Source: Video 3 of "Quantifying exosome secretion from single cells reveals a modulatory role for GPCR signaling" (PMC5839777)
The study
The authors build pH-sensitive fluorescent reporters from tetraspanin proteins and use live imaging of single cultured cells to study fusion of multivesicular bodies (MVBs) with the plasma membrane, the step that precedes exosome release, and what controls it.

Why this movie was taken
It is part of the description of the reporter in different cell types, here primary human umbilical vein endothelial cells (HUVECs). The cells express CD63-pHluorin, the tetraspanin CD63 with a pH-sensitive GFP in its first extracellular loop. The tag is quenched when it faces an acidic lumen and fluoresces at neutral pH. Greyscale shows pHluorin brightness. Imaging is by TIRF microscopy, which detects signal at or near the membrane facing the coverslip, at room temperature. No stimulation is mentioned for this movie. Single panel, 201 frames; the printed clock runs from 0 to 100 s, about 0.5 s per frame (the methods give 2 Hz). No scale bar is visible.

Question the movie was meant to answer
In a primary, nontransformed cell, does the CD63-pHluorin signal at the plasma membrane change over time, and if so where, how often and in what way?

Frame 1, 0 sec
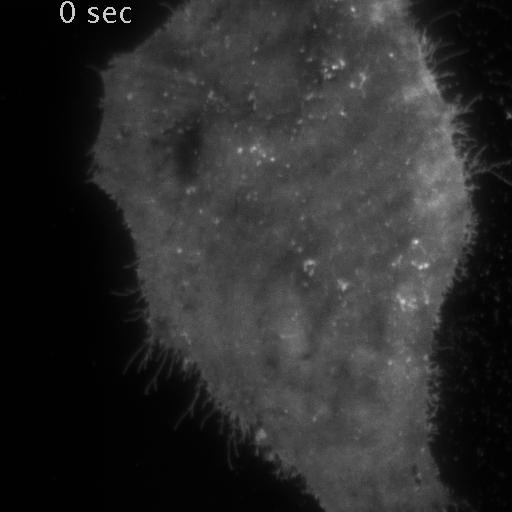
This endothelial cell keeps CD63 in two connected pools: a surface pool, and a larger one known from other work to sit in late endosomes and MVBs. The pHluorin loop faces the lumen in both the MVB's limiting membrane and its intraluminal vesicles, so proton pumping keeps it dark. When an MVB fuses with the plasma membrane, its lumen neutralises and the tag should light up abruptly at that spot; the signal then fades as CD63 spreads, vesicles leave or membrane is retrieved and reacidified. The movie tests whether an unstimulated primary cell does this spontaneously. In HUVECs, CD63 also reaches Weibel-Palade bodies, acidic secretory granules whose exocytosis could look similar.

At this moment the surface pool dominates. CD63 lights the whole adherent membrane and the thin filopodia or retraction fibres along its margins, so the cell is spread and attached; the darker patch is probably membrane lifted from the glass. Scattered puncta and a few irregular clusters, one nearly ring-shaped, mark CD63 concentrated at neutral pH. They could be tetraspanin-rich domains, endocytic structures not yet acidified, or exosomes held at earlier fusion sites. One frame cannot separate these, and quenched MVBs are invisible, so no fusion can be claimed yet.

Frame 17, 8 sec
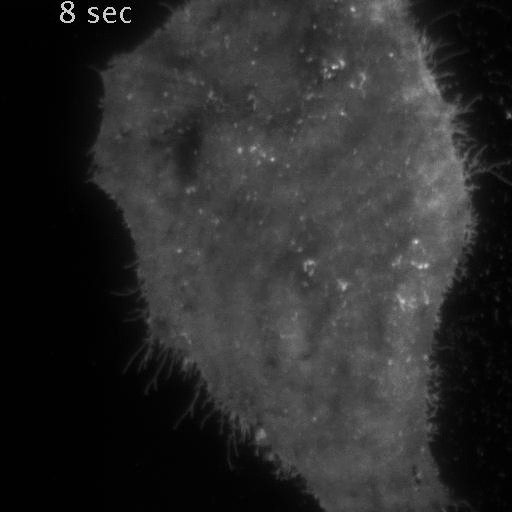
The cell shows no clear fusion event over these 8 s. No new bright spot appears abruptly in the adherent membrane, and the surface CD63 pool, the cell margin and its thin fibres hold steady. Any MVBs waiting beneath the membrane therefore stay acidic and dark, which fits fusion being intermittent in an unstimulated cell, though so short a window cannot give a rate.

The puncta and irregular clusters, including the ring-like one, keep their places and nearly the same brightness. CD63 in them is therefore held in place rather than spreading freely into the surrounding membrane, and they are not fusion sites caught just before their signal decayed. This weakens the idea of endosomes travelling along microtubules, which would probably have shifted by now. Anchored tetraspanin-rich domains, stationary endocytic structures still at neutral pH, or exosomes retained from earlier fusions all remain possible. These stable sites form the baseline against which a sudden fusion would stand out.

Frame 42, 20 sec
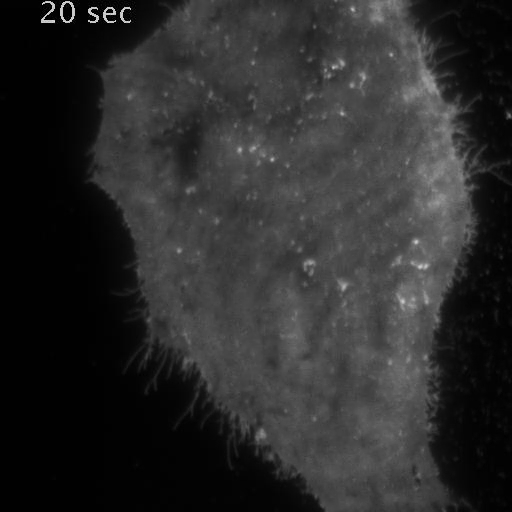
The cell still shows no clear MVB fusion by 20 s. No patch of adherent membrane lights up abruptly and then decays, and the surface CD63 pool and marginal fibres stay steady. In other cells, luminally tagged CD63 stays bright after fusion for anything from about 2 s (PMC10497535) to more than 10 min after a calcium ionophore (PMC6080937). A typical event would therefore probably have been noticed, although a very brief or dim release could be missed. Twenty quiet seconds in one unstimulated cell suggest that fusion is infrequent here, but do not show that it is absent.

The clusters hold their sites, including the ring-like one. Puncta in the group nearest the cell margin differ slightly in arrangement and relative brightness, without any lasting gain in CD63 signal. Such small changes could be jostling of tethered, neutral endocytic structures, or slight movement in depth within the TIRF field; they are too small to separate these from retained exosomes or tetraspanin domains.

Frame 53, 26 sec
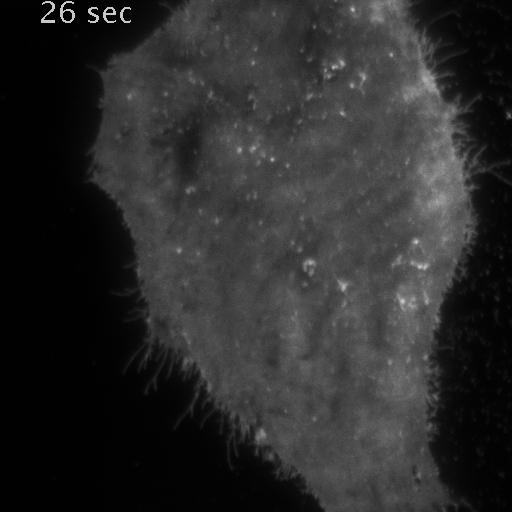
The cell still shows no MVB fusion through 26 s: no spot in the adherent membrane brightens suddenly and then fades, and the surface CD63 pool stays level, with no sign of a large net delivery or retrieval. Any MVBs docked below remain acidic and unseen.

The ring-like cluster and its compact neighbour persist without dimming. The group near the margin and the one toward the upper part of the cell rearrange only slightly, with small shifts in the brightness of individual puncta that resemble the earlier jostling. In other cells, newly internalised vesicles usually acidify within a minute or so, so 26 s of steady signal makes sealed, acidifying endosomes somewhat less likely. CD63 at these sites probably still faces neutral medium, in surface-connected membrane, tetraspanin domains or trapped exosomes, although slowly acidifying compartments are not excluded.

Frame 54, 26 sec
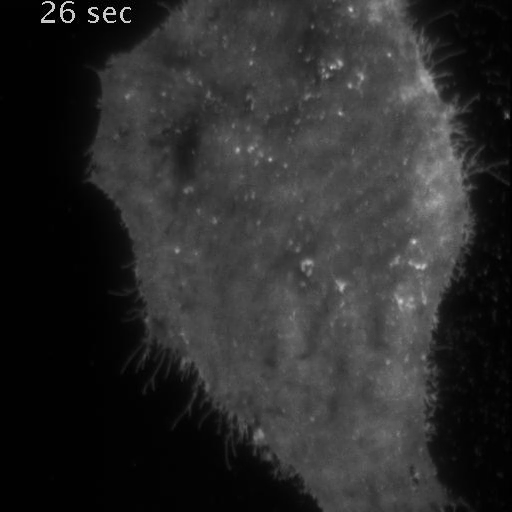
The cell does not visibly change over this half-second step. No MVB fusion appears: no spot in the adherent membrane lights up, and the surface CD63 pool, the brighter membrane along the margin and the marginal fibres keep their signal. The cell has not migrated either, because its clusters, its edges and the specks on the glass outside it all move together by the same small amount, as a stage shift would produce.

The ring-like cluster, its compact neighbour and the group near the margin keep their shape and spacing, so CD63 at these sites remains confined and at neutral pH. At 2 Hz, a fusion would be expected to appear within a frame or two and then decay over seconds, so this pair adds only one more quiet interval. It does not help separate tetraspanin domains, surface-connected membrane and retained exosomes.

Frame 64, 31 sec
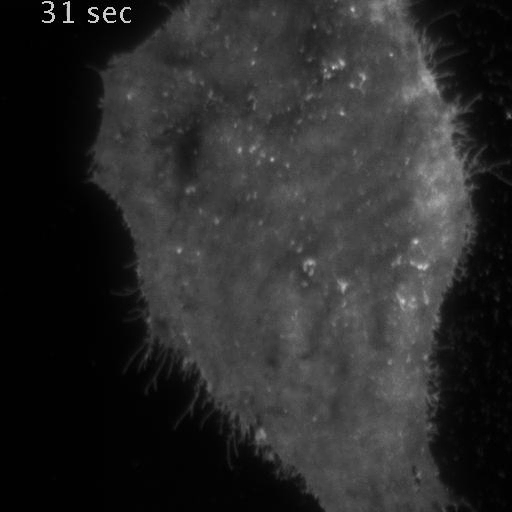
The cell again shows no MVB fusion between 26 and 31 s. No spot in the adherent membrane brightens suddenly and then fades, and the surface CD63 pool and marginal fibres hold their level. This extends the quiet baseline to about half a minute, consistent with infrequent spontaneous fusion in this cell, though one cell still cannot give a rate.

CD63 stays confined at its existing sites. The ring-like cluster, its compact neighbour and the groups near the margin keep their spacing, and their slight changes in outline are no larger than the variation between neighbouring frames. The broad, brighter zone of membrane along the margin also persists, so it is unlikely to be CD63 spreading from a recent fusion, which should have dispersed or dimmed. It more probably reflects closer contact with the glass or folded membrane, both of which would raise the TIRF signal without any delivery of CD63.

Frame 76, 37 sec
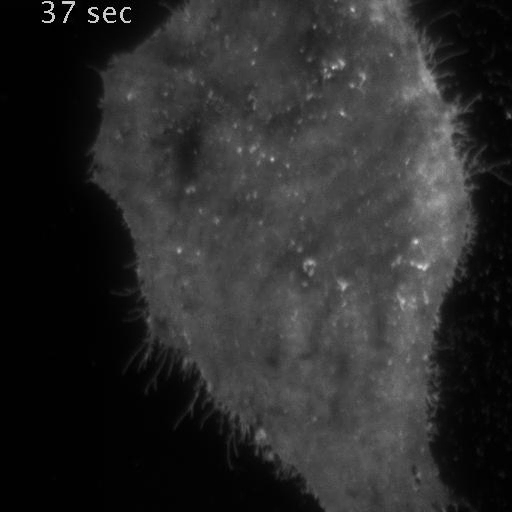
The cell does not visibly change between 31 and 37 s. No spot in the adherent membrane lights up abruptly, and the surface CD63 pool and marginal fibres stay level, so no MVB fusion is detected and the unstimulated baseline is still quiet.

CD63 also stays confined at its established sites. The ring-like cluster keeps its form, while its compact neighbour and the lower group near the margin brighten and dim slightly from frame to frame without a lasting trend. That reversibility argues against exosomes leaving these sites or the compartments acidifying, either of which should give a sustained loss of signal. Small movements in depth within the TIRF field, or slight focus changes, are the likelier cause. The steadiness fits surface-connected membrane, tetraspanin domains or tethered exosomes, but still cannot tell them apart.

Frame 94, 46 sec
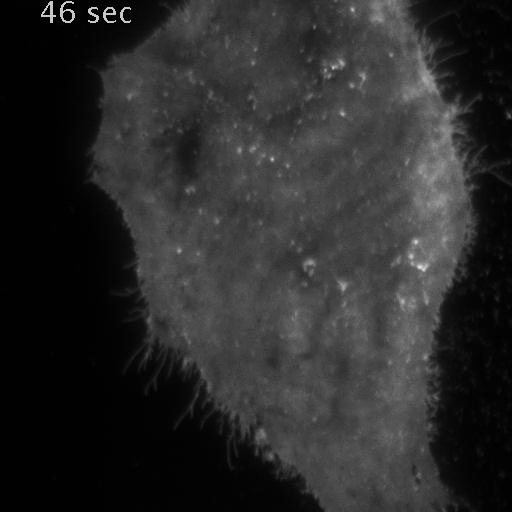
The cell has probably exposed the CD63 of an acidic compartment to neutral pH near the margin, its first abrupt, lasting local gain. At 44 s, within a single half-second frame, a bright punctum appears between the isolated upper punctum and the elongated cluster below it, where no punctum stood before. It is still there at 46 s, so the group now forms an open arc.

Onset at full brightness, without a visible approach, fits a small MVB, or a Weibel-Palade body, fusing and neutralising its lumen. Over the next 2 s the spot loses a little over a tenth of its added signal while the membrane immediately around it, especially toward the upper punctum, gains some. This suggests that part of the CD63 moves a short way out of the fused compartment. No broad halo forms, however, and the spot lies close to structures that were already bright, so a neutral endosome or tubule moving closer to the glass is not excluded. Continued decay at a fixed place over the next seconds would support fusion, whereas sideways movement would favour rearrangement. Elsewhere the ring-like cluster and the surface pool stay steady.

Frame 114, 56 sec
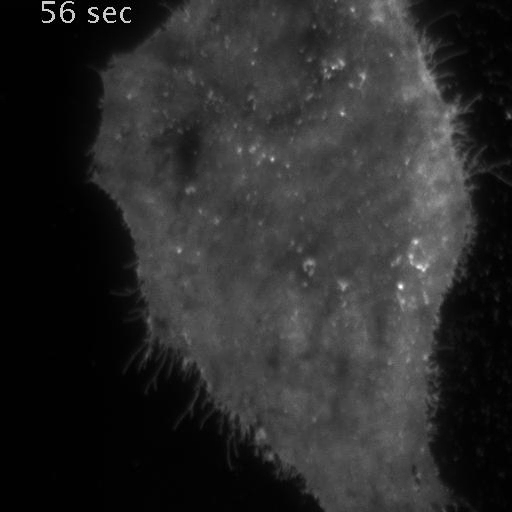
An MVB has probably fused with the plasma membrane near the cell margin, in the clearest such event so far. At 48 s, within a single half-second frame, CD63-pHluorin lights up as a compact, bright spot at the upper edge of the lower marginal cluster, where there was only faint signal before. It stays in place, loses about a quarter of its added signal within about 5 s, with a time constant near 2 s, and is then level to 56 s.

Onset at full brightness without a visible approach fits an acidic lumen suddenly neutralised through a fusion pore. The quick partial loss suggests that some CD63 left the site, by spreading in the membrane or on released exosomes, although a faint rim around the spot is barely above the background variation. Partial reacidification or bleaching could contribute. The remaining three quarters stay put, perhaps on tethered exosomes or in membrane that has not flattened. A Weibel-Palade body could behave in the same way. A neutral vesicle rising into the TIRF field is less likely, but remains possible.

The earlier candidate in the neighbouring arc also keeps its position and shows a smaller partial loss, just under a fifth in about 5 s, before it levels. That weakens sideways rearrangement and makes a second fusion more plausible. The surface pool and ring-like cluster are steady, so these changes are local.

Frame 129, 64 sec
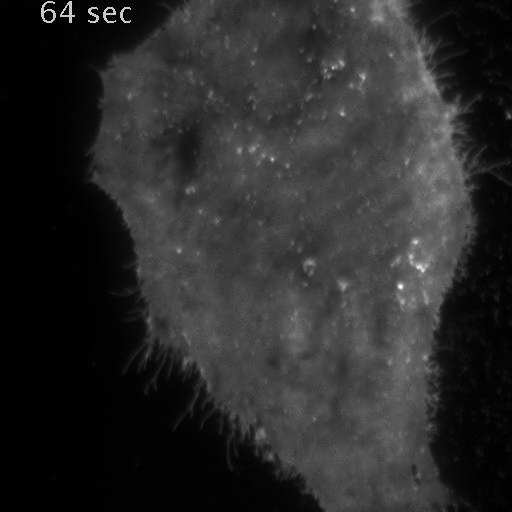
The probable fusion site near the margin still holds most of its CD63 about 16 s after it lit up, and no further fusion appears between 56 and 64 s. The spot stays compact and fixed at the upper edge of the lower cluster and no longer dims, so the early partial loss has stopped. CD63 now at this site is neither spreading into the surrounding membrane nor being rapidly reacidified. If an MVB did fuse, a mobile fraction probably left within seconds, while the rest stays on tethered exosomes or in limiting membrane that has not flattened. A neutral vesicle that arrived and stopped remains an alternative, though it would not readily explain a quick loss followed by a plateau.

In the neighbouring arc, the newer and the isolated puncta keep their places, but the elongated cluster is slowly changing shape. Its lower tip brightens and edges away, while an arm reaching toward the margin fades. CD63 there moves gradually, as a tubule or membrane fold being reshaped might, and nothing lights up abruptly, so this is not a second event. The ring-like cluster and surface pool remain steady.

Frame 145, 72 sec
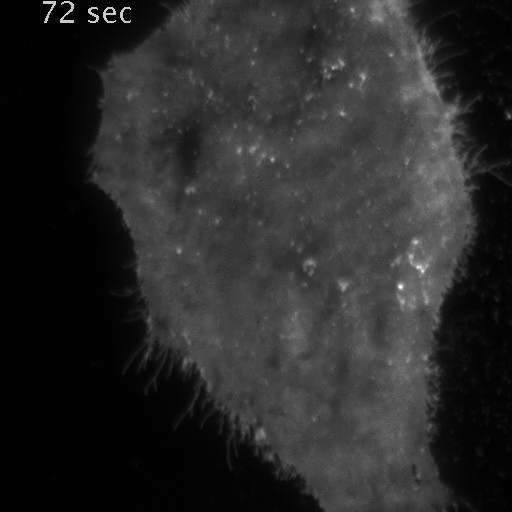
The endothelial cell shows no new MVB fusion between 64 and 72 s. The probable fusion site near the margin keeps its CD63 as a compact, fixed spot about 24 s after it lit up, without further dimming, so the early partial loss remains at its plateau.

This persistence does not identify what fused, if fusion occurred. An MVB holds CD63 on intraluminal vesicles, which could stay as exosomes caught at the surface; in HeLa cells, tetherin holds exosomes there (PMC5033606). But mature Weibel-Palade bodies also contain CD63-positive intraluminal vesicles (PMC8717947). In stimulated HUVECs, transient fusion can leave a rounded Weibel-Palade body that keeps CD63 in its membrane for tens of seconds (PMC4169479). Either organelle could therefore give a lasting spot, and a neutral vesicle that arrived and stopped is not excluded.

In the neighbouring arc, the elongated cluster goes on reshaping: its lower tip keeps edging away and the fainter arm beside it dims further, while the newer and the isolated puncta stay put. The ring-like cluster and surface pool remain steady.

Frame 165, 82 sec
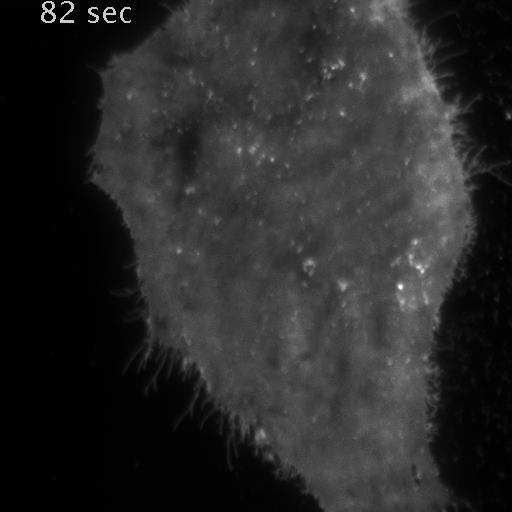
The endothelial cell shows no further MVB fusion between 72 and 82 s: no spot in the adherent membrane lights up abruptly, and the surface CD63 pool shows only a slight overall fading, as bleaching would give. Its activity so far amounts to one probable fusion and one less certain candidate, both near the same margin. That hints at a local site for MVB delivery, but two uncertain events cannot establish one.

The probable fusion site still holds a compact, fixed CD63 spot about 34 s after it lit up, with no further loss since its first few seconds. Complete dispersal, or resealing with quick reacidification, therefore becomes less likely for the CD63 that remains, while tethered exosomes or a lasting narrow pore remain plausible. A stationary neutral vesicle is not excluded.

In the neighbouring arc, the newer and the isolated puncta keep their places but dim slightly together. The elongated cluster's lower tip has now moved a short way from where the cluster first ended, and the arm it left has nearly faded, so this slow displacement of CD63 is coming to rest. The ring-like cluster also persists.

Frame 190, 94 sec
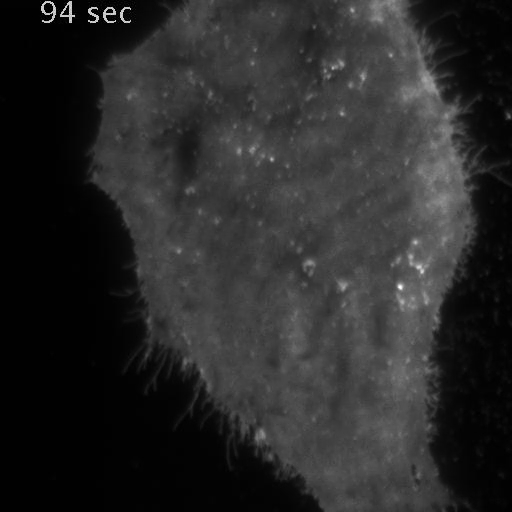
The endothelial cell shows no further MVB fusion between 82 and 94 s. No spot in the adherent membrane lights up abruptly and stays lit, and the surface CD63 pool nearly holds its level.

The probable fusion site near the margin remains a compact, fixed CD63 spot about 46 s after it lit up, still close to the plateau reached after its quick partial loss. The tag there still faces neutral pH, and the remaining CD63 is still confined. Tethered exosomes or an unflattened, open compartment would explain this. In other cells, CD63 signals at fusion sites range from about 2 s (PMC10497535) to more than 10 min after a calcium ionophore (PMC6080937), so persistence does not rule fusion out. A neutral vesicle that arrived and stopped remains possible; in MCF-7 cells, however, neutral vesicles entering the TIRF field kept moving and fluctuated in brightness (PMC10497535), unlike this spot.

The neighbouring arc, including the earlier candidate, and the ring-like cluster keep their places, with only small changes in brightness. CD63 changes in this cell therefore remain sparse and local.

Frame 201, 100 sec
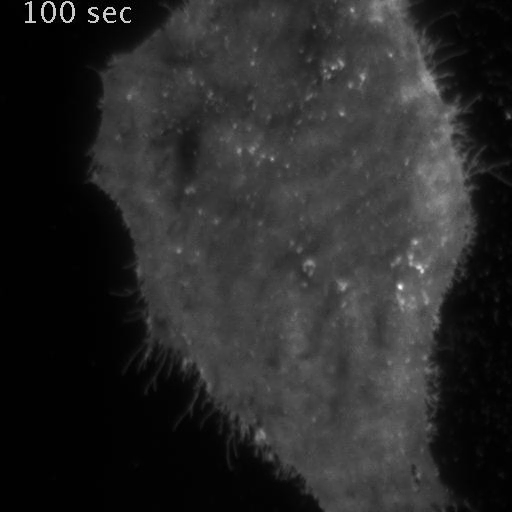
The endothelial cell ends the recording without another MVB fusion: between 94 and 100 s no spot in the adherent membrane lights up and stays lit, and the surface CD63 pool and marginal fibres hold their level. The probable fusion site is still a compact, fixed spot about 52 s after onset, near its plateau, so its remaining CD63 is confined and at neutral pH. The arc beside it shows no new change, and the ring-like cluster persists.

Over 100 s, then, this unstimulated primary cell shows one probable fusion and one less certain candidate. Both appeared within half a second near the same margin, lost part of their signal within about 5 s and then persisted, against a surface pool that fades only slowly. That is compatible with occasional spontaneous MVB fusion that leaves much of the CD63 at the site, but one cell gives no reliable rate. Because most of each signal stayed, neutral vesicles that arrived and stopped remain possible. Briefly acidifying the medium would quench surface-exposed CD63-pHluorin but spare a sealed neutral vesicle. A Weibel-Palade marker such as von Willebrand factor would test whether that organelle fused instead.

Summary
This endothelial cell stores CD63 in acidic MVBs, where pHluorin is dark, and in a visible surface pool. Fusion should open the MVB lumen to neutral medium and light the tag abruptly at one spot. Before 44 s the cell showed no clear fusion: the surface pool was steady, and CD63 in older puncta and a ring-like cluster stayed confined at neutral pH. At 44 s, within half a second, a CD63 spot appeared in the arc of puncta near one margin, a candidate fusion. At 48 s, again within half a second, a brighter compact spot lit up at the upper edge of the adjacent lower cluster, the most probable fusion. The brighter spot lost about a quarter of its added signal within about 5 s and the candidate just under a fifth; both then persisted to 100 s. No further event was detected. If MVBs fused, some CD63 probably left quickly while the rest stayed on tethered exosomes or in membrane that did not flatten. A Weibel-Palade body, or a neutral vesicle that arrived and stopped, remains possible.

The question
Partly answered. CD63-pHluorin signal does change in this unstimulated primary cell, but sparsely and locally: two abrupt gains in 100 s, both near the same margin, against a surface pool that fades only slowly, by about 9%. The 26 and 46 s frames bracket the arc's change; the 46 and 56 s frames bracket the brighter spot. Abrupt onset, a fixed place and an early partial decay favour fusion. The movie does not establish MVB fusion, because most of each signal persisted, any spread into the surrounding membrane was faint, and no marker separates MVBs from Weibel-Palade bodies, which also carry CD63-positive intraluminal vesicles (PMC8717947). One cell gives no reliable rate, and brief or dim events could have been missed.

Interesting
1. Both gains arose beside existing neutral CD63 clusters, 4 s apart. The cell may reuse delivery sites, or CD63 may redistribute within clusters; the lower cluster already looks fainter at 46 s than at 26 s, and the elongated cluster's lower tip slowly moves away and brightens between about 28 and 80 s. Confidence in a fusion hotspot is low. Mapping many events against microtubules and MVB markers, with randomised positions as a control, would test it.

2. Both spots show a quick partial loss and then a long plateau. In two other recordings of the study, many spots with equally abrupt onsets lost half or more of their signal within about 16 s or 40 frames, although some persisted. A mobile and a retained CD63 fraction would explain the plateau here; partial resealing could too. Confidence in the two phases is high for the brighter spot and moderate for the other. Pulses of acid medium, with separate labels for limiting membrane and intraluminal vesicles, would test the cause.

3. The ring-like cluster kept CD63 confined and bright throughout. It could be a tetraspanin domain, a surface-connected invagination or retained exosomes. Its persistence is certain, its identity is not. Brief acidification would test exposure to the medium; correlative electron microscopy would show its structure.

4. The glass beside the margin with the candidate events carries many faint specks, while that beside the opposite margin looks nearly clean. The cell may have left exosomes or membrane fragments there while retracting. Confidence is low, since neighbouring cells or debris could be the source. Longer imaging, untransfected controls and staining for CD63 and integrins would help.

